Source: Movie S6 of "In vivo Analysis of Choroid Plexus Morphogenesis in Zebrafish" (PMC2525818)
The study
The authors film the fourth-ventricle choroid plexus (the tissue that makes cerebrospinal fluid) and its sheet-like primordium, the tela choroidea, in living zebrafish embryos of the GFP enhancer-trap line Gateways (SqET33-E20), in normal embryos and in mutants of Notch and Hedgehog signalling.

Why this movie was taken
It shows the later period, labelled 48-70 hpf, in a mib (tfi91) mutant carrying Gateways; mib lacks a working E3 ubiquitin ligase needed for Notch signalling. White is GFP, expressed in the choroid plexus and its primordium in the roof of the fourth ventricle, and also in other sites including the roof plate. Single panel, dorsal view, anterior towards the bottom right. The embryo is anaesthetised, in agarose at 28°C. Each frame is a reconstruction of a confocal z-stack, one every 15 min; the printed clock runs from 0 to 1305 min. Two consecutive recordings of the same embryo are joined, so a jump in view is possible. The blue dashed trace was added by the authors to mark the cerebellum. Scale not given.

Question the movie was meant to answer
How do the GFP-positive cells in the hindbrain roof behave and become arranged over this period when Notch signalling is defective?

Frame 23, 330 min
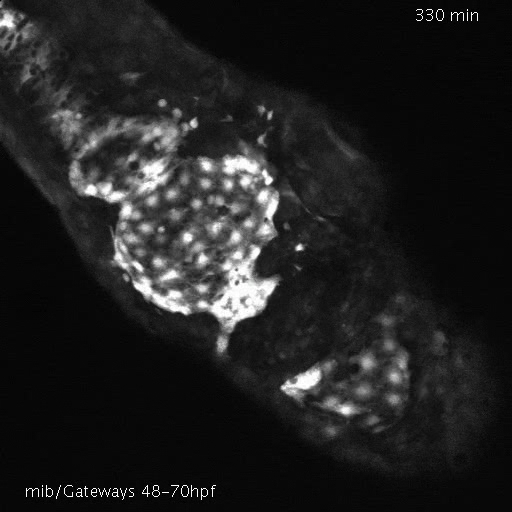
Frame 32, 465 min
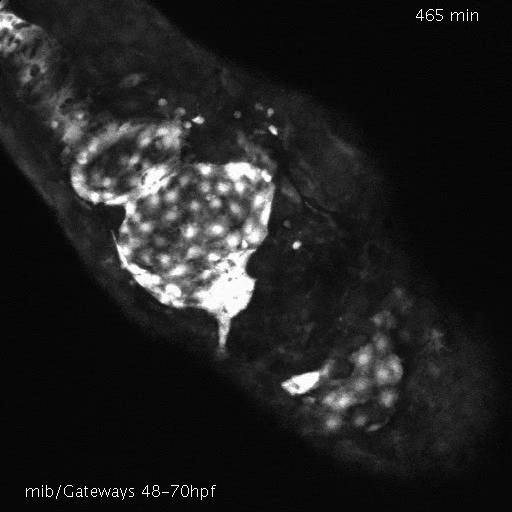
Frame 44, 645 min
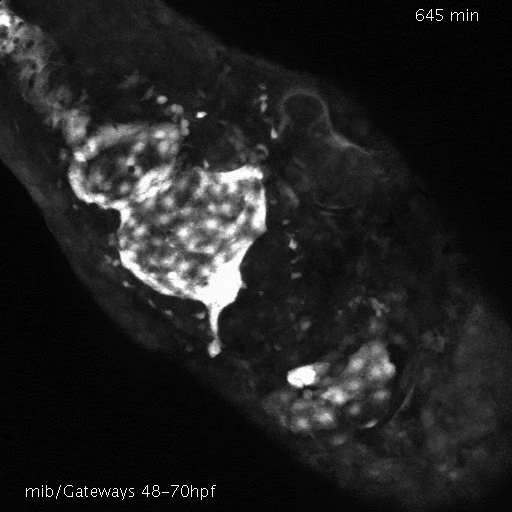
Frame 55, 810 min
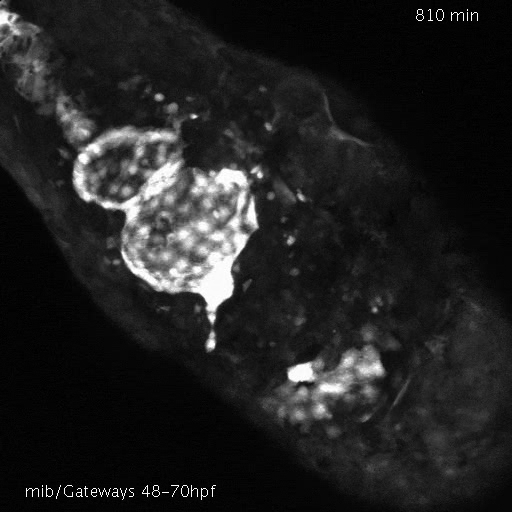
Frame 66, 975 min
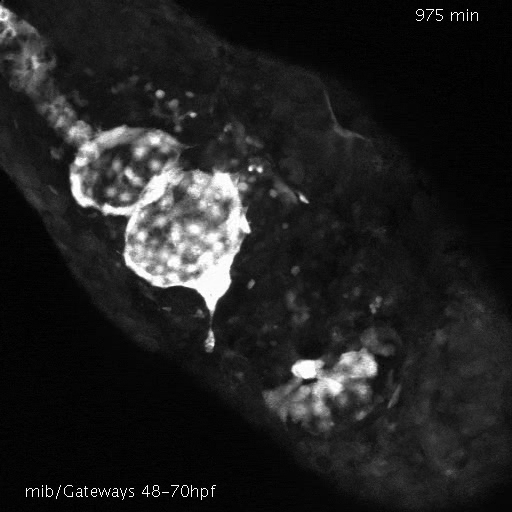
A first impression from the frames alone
Interior spots seem to get fewer rather than crowding in proportion as the field shrinks, as if the border takes up sheet cells. Seen: the field loses about half its area, yet by 1005-1140 min the remaining interior spots look only modestly closer together and there are clearly fewer of them. Over the same period the border and funnel widen into saturated masses. If every cell stayed in a uniformly shrinking lattice, spacing should fall by nearly a third. Inference: cells next to the edge may be incorporated into a multilayered or columnar rim, so that flat tela becomes plexus-like epithelium from the edge inward instead of at a midline core. Overlap, extrusion, cell death, or saturation hiding spots could give the same picture. The notes describe closer packing but do not ask where the interior cells went.

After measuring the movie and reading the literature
Shrinking brain-roof sheet: cell loss mostly unproven
In one Notch-pathway mutant fish, a glowing sheet of hindbrain-roof cells halves in area; 20 of 31 deep spots can be followed and draw together in step with the sheet, while spots near its edge are lost from view too early to say whether the border takes them up.

What could not be shown comes first. Spots near the edge could not be followed: 1 of 12 starting 12-20 pixels inside it reaches frame 77, and all 11 losses occur by frame 45. From frame 71 fewer deep spots are visible than simulations without cell loss predict. So border uptake is not excluded, and nothing here tests depth or cell shape.

During plexus formation the flat tela choroidea compacts. The first reader saw spots in a mib field become fewer, not proportionally closer, and inferred that the border absorbs sheet cells. The fall in number is visible: the field drops to 0.54 of its area between frames 23 and 77 and spots more than 12 pixels inside it from 39 to 22. A fixed margin exaggerates this, because it becomes a larger share of a smaller sheet.

The spacing claim fails where it can be tested. Sixteen spots tracked from frame 23 to 77 contract by an area factor of 0.46; neighbour distances fall to 0.73, the square root of the field ratio, and about nine in ten neighbour pairs persist. Of 31 deep spots, 22 are followed to frame 66 and 20 to 77. None of the 11 lost ends inside the scaled rim; five end in the funnel zone.

To judge the missing spots, frame 23 was shrunk along the measured deformation, brightened and clipped, with no cell removed. Uniform gain predicts 24 at frame 66 and 21 at 77; the real counts are 24 and 20, from 28. Across thresholds the match holds at frame 66 except at the strictest; the real count is 1-5 lower at frames 71-77 and 6-9 lower at 82. Matching local brightness does not remove the gap: 1-4 at frame 66, 2-6 at 77. Some late loss, folding or overlap may be real.

The border does not generally widen. The lower-left rim is steady in field units while the interior brightens faster. The right border saturates to about 30 pixels of material depth, in tissue already brighter at frame 23; the funnel side saturates early.

The bright border is present in the earlier mib movie; wild type compacts around a core. This is one mib embryo.

The paper reports impaired coalescence and no fragmented mib cells. Its Table 1 counts cells only at 36 hpf, and its TUNEL and pH3 figures lack mib. GFP is known to rise as plexus cells coalesce. I conclude, at about 0.6, that the deep sheet compacts roughly evenly, as coalescence implies, and that edge-inward conversion is unsupported but open near the margin.

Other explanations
1. Border or funnel takes up nearby sheet cells: about 0.2. For: 11 of 12 near-edge spots lost, 4 in the funnel zone, plus 5 of 11 deep losses there; right border saturates to 30 px and the funnel side early; late shortfall. Against: only 1 of 22 losses ends inside the scaled rim; surviving spots do not sink toward the edge (scaled depth change -0.2 px to frame 66, +2.0 to 77 for deep spots); lower-left rim steady in field units.
2. Folding or overlap at the funnel neck: about 0.3, compatible with the main reading and with rival 1. For: funnel shrinks and saturates by frame 34; fast local movement at frames 17-30. Untestable in a projection.
3. Cell death or extrusion: about 0.1. For: faint track 58 ends at frame 69 in a dark patch, with small bright bodies nearby at frames 55-60; late shortfall. Against: authors report no fragmented cells in mib; no TUNEL for mib.
4. Focus change or splice: unlikely. Interior count 32 -> 30 across the join, but many near-edge tracks end at frames 36-45 (11 of 12 lost by 45, 6 by 36), so some breaks may come from the join.
5. Brightness re-scaling by the authors: cannot be separated from GFP accumulation.

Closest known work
Nearest: PMC2525818 (source, read): same movie; reports coalescence. Left over here: the measured proportional contraction of 16-18 tracked spots in one embryo, a refinement and not a new phenomenon.
PMC2528000 (opened, passages): Et-Mn16 plexus cells coalesce at the midline; DAPT from 50 hpf widens the plexus, which remains a monolayer. Same tissue and pathway; different line and perturbation, no tracking of this field.
PMC4226144 (opened, passages): GFP intensity rises as plexus cells coalesce by about 72 hpf. Same brightening with compaction; different line, not mib.
PMC6395062 (opened, passages): veil cells at the roof-plate margin; restricting expansion extrudes squamous cells and veil daughters. Possible rim identity; sheet growth, no mib plexus.
PMC4231874 (opened, passages): review of tela coalescence; the passages read do not treat the mib border.

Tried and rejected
Fixed 12-px rim count: margin is a growing share of a shrinking field.
Raw track survival, 14 of 39 from frame 12 to 66, and stitched survival, 21 of 43 from frame 23 to 77: reported as counts against retention, but tracker breaks inflate them.
Explaining the late shortfall by local brightness and clipping: tried with the local-gain null and not borne out.
Total intensity as a conserved quantity: 2.35M to 1.88M, confounded by clipping and the splice.
Wild-type and smu rim/inner ratios: masks include dim surrounding cells; qualitative only.

